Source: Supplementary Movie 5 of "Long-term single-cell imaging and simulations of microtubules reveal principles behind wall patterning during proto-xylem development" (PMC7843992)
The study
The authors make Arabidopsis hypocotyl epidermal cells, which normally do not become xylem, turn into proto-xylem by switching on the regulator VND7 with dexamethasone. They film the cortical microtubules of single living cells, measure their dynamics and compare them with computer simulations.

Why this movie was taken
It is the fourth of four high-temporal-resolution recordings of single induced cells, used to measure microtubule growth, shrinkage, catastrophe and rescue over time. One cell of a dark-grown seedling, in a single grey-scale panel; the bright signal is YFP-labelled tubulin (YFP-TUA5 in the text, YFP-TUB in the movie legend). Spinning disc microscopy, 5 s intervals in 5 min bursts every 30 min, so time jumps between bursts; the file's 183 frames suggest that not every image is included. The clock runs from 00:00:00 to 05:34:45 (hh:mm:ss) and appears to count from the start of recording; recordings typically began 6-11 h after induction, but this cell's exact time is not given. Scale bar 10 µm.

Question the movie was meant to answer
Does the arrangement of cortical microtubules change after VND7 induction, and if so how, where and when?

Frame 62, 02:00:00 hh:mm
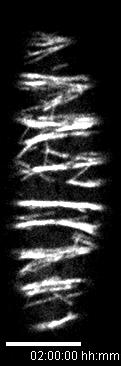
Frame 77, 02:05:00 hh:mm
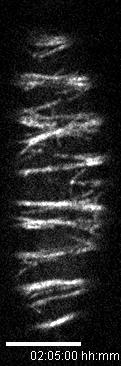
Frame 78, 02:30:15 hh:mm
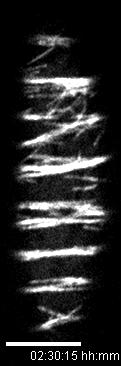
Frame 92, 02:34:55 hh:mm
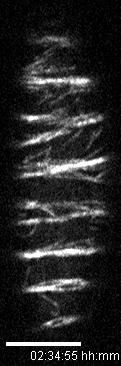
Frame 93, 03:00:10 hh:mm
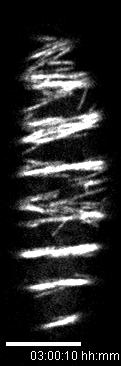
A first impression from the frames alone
Over-dense band pairs resolve into one band at an intermediate position, as if spacing were being corrected. Frames: at 02:00:00 most bands are about 4-6 µm apart. The pair below mid-cell is only about 2.5-3 µm apart and the upper mid-cell pair about 2 µm. These two sites are also the last to become orderly. The lower pair passes through a mesh (03:00-03:05) and a V (03:30), then is one band by 04:00:00, between the two old positions and roughly midway between its new neighbours. The upper pair becomes an oblique zone, a fork, then a closely doubled band. Inference: the late upper half may reflect spacing defects rather than a polarity along the cell, and the system may select a wavelength. Simple loss of one band would leave the survivor where it was. An intermediate position instead suggests lateral zippering, joining of opposite arms, or a moving positional signal. Most of the change was unfilmed.

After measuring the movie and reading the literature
Two close microtubule bands merge into one
In a plant cell turning into a water vessel, two microtubule bands that formed too close together became one band lying between them, a kind of merging that the source paper already describes in another cell.

As an Arabidopsis epidermal cell is forced to become proto-xylem, its microtubules gather into bands that foreshadow wall thickenings. The first reader saw two pairs of close bands each become one band in between, and proposed that spacing was being corrected.

What went against this comes first. Only 1 of the 2 named sites fully resolves: the upper pair is still double on the left at the end. The two sites are not the last to become orderly, since the top end remains a V. Across Movies 2-5, neighbouring peaks 1.8-3.2 µm apart persisted to the next burst in 48 of 100 steps, became one peak near an old position in 37, and became one intermediate peak in only 6. The count is rough, with non-independent steps and early mesh, but supports no general rule.

The lower pair itself is real. At 02:00 its bands lie 2.4 µm apart. They pass through a mesh and a V, and by 04:00 one band lies between the old positions while the neighbours hardly move. The spread more than halves around a stable centre. The right side closes first; the left keeps arms longer and is double again at 05:34.

Much of this was unfilmed, so Movie 1, recorded every 30 s, is the best guide. At 2 of 2 close-pair sites there, bands converge and fuse; in the upper one both partners visibly move. I therefore favour lateral merging for the Movie 5 lower pair, at about 75%. Loss of one arm, or disassembly and rebuilding during the gaps, remain possible. The molecular cause is untested, because tubulin alone cannot separate zippering from a shifting membrane signal.

Spacing correction cannot be decided. In Movie 5 the pair's midpoint and the neighbours' midpoint are only 0.4 µm apart. In Movie 1 the lower merged band ends between the two predictions. In Movie 4 one pair nearly closes on one side, then reopens to 2.9 µm and persists to the end; in Movie 2 a crossed pair persists for the last hour.

The finding is in the source paper. Fig. 1a,b marks close bands merging in the Movie 1 cell, and the text describes shifting, merging and subsequent equal spacing; the Discussion suggests a Turing-like mechanism. Supplementary Fig. 7a shows this very cell. Left over are a second example in cell 4 and one uncommented reversal in cell 3 (Supplementary Fig. 6a). Interest is low.

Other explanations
1. Loss of one band with the other in place: the commonest way two peaks became one in Movies 2-5 (37 of 43 at 1.8-3.2 µm), so a serious prior. For the Movie 5 lower pair about 10%: the final band sits between both old positions in all three columns at 04:00 and the neighbours are fixed, but the middle column first lost its upper arm.
2. Disassembly and reassembly at a new site in the unfilmed gaps: about 12%. For: mesh at 03:00-03:35; the authors' gap/band stability ratio falls to about 1 at 03:00 in this cell (Supplementary Figs. 7d, 9d). Against: the site is never empty, and Movie 1 shows gradual convergence.
3. Active wavelength selection (Turing-like prepattern): could underlie any of these; not tested. The authors suggest it.
4. Artefact: about 3%. Neighbours serve as references; the authors' projections of this cell show the same sequence.
5. Rings joining into spiral turns: not testable, one face only. Supplementary Fig. 1f shows that rings and spirals coexist.

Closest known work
PMC7843992 (source, opened): nearest. Same system, same phenomenon, same idea of regular spacing; its marked example is the Movie 1 cell, not Movie 5. Left over here: a second example in cell 4, the uncommented reversal in cell 3 and a rough count of fates. PMC11811878 (opened, passages): simulates microtubules in a fixed band pattern; no merging in the passages read. PMC10901209 (opened, passages): ROP models in which clusters compete or coexist at regular spacing; theory only. PMC9065968 (opened, keyword passages): review, no merging found. Higa et al. 2024 on MIDD1 and wall spacing: seen only as a citation, not opened.

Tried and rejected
Final position as a test of averaging versus spacing correction: not decisive. 'Close pairs always resolve': rejected; 48 of 100 steps persisted, though Movies 2-4 end at 3-3.5 h and later merging is possible. 'Single survivors are usually intermediate': rejected, 6 of 43 at 1.8-3.2 µm and 9 of 42 at 0.9-1.8 µm; burst steps, peak noise (19 of 102 false single peaks in the control) and mesh make this count rough. 'Last to order': rejected. Integrated intensity as a test of polymer conservation: unusable because of bleaching and display saturation. Marking one band by photoconversion, or a ROP/MIDD1 marker: cannot be run on these files.

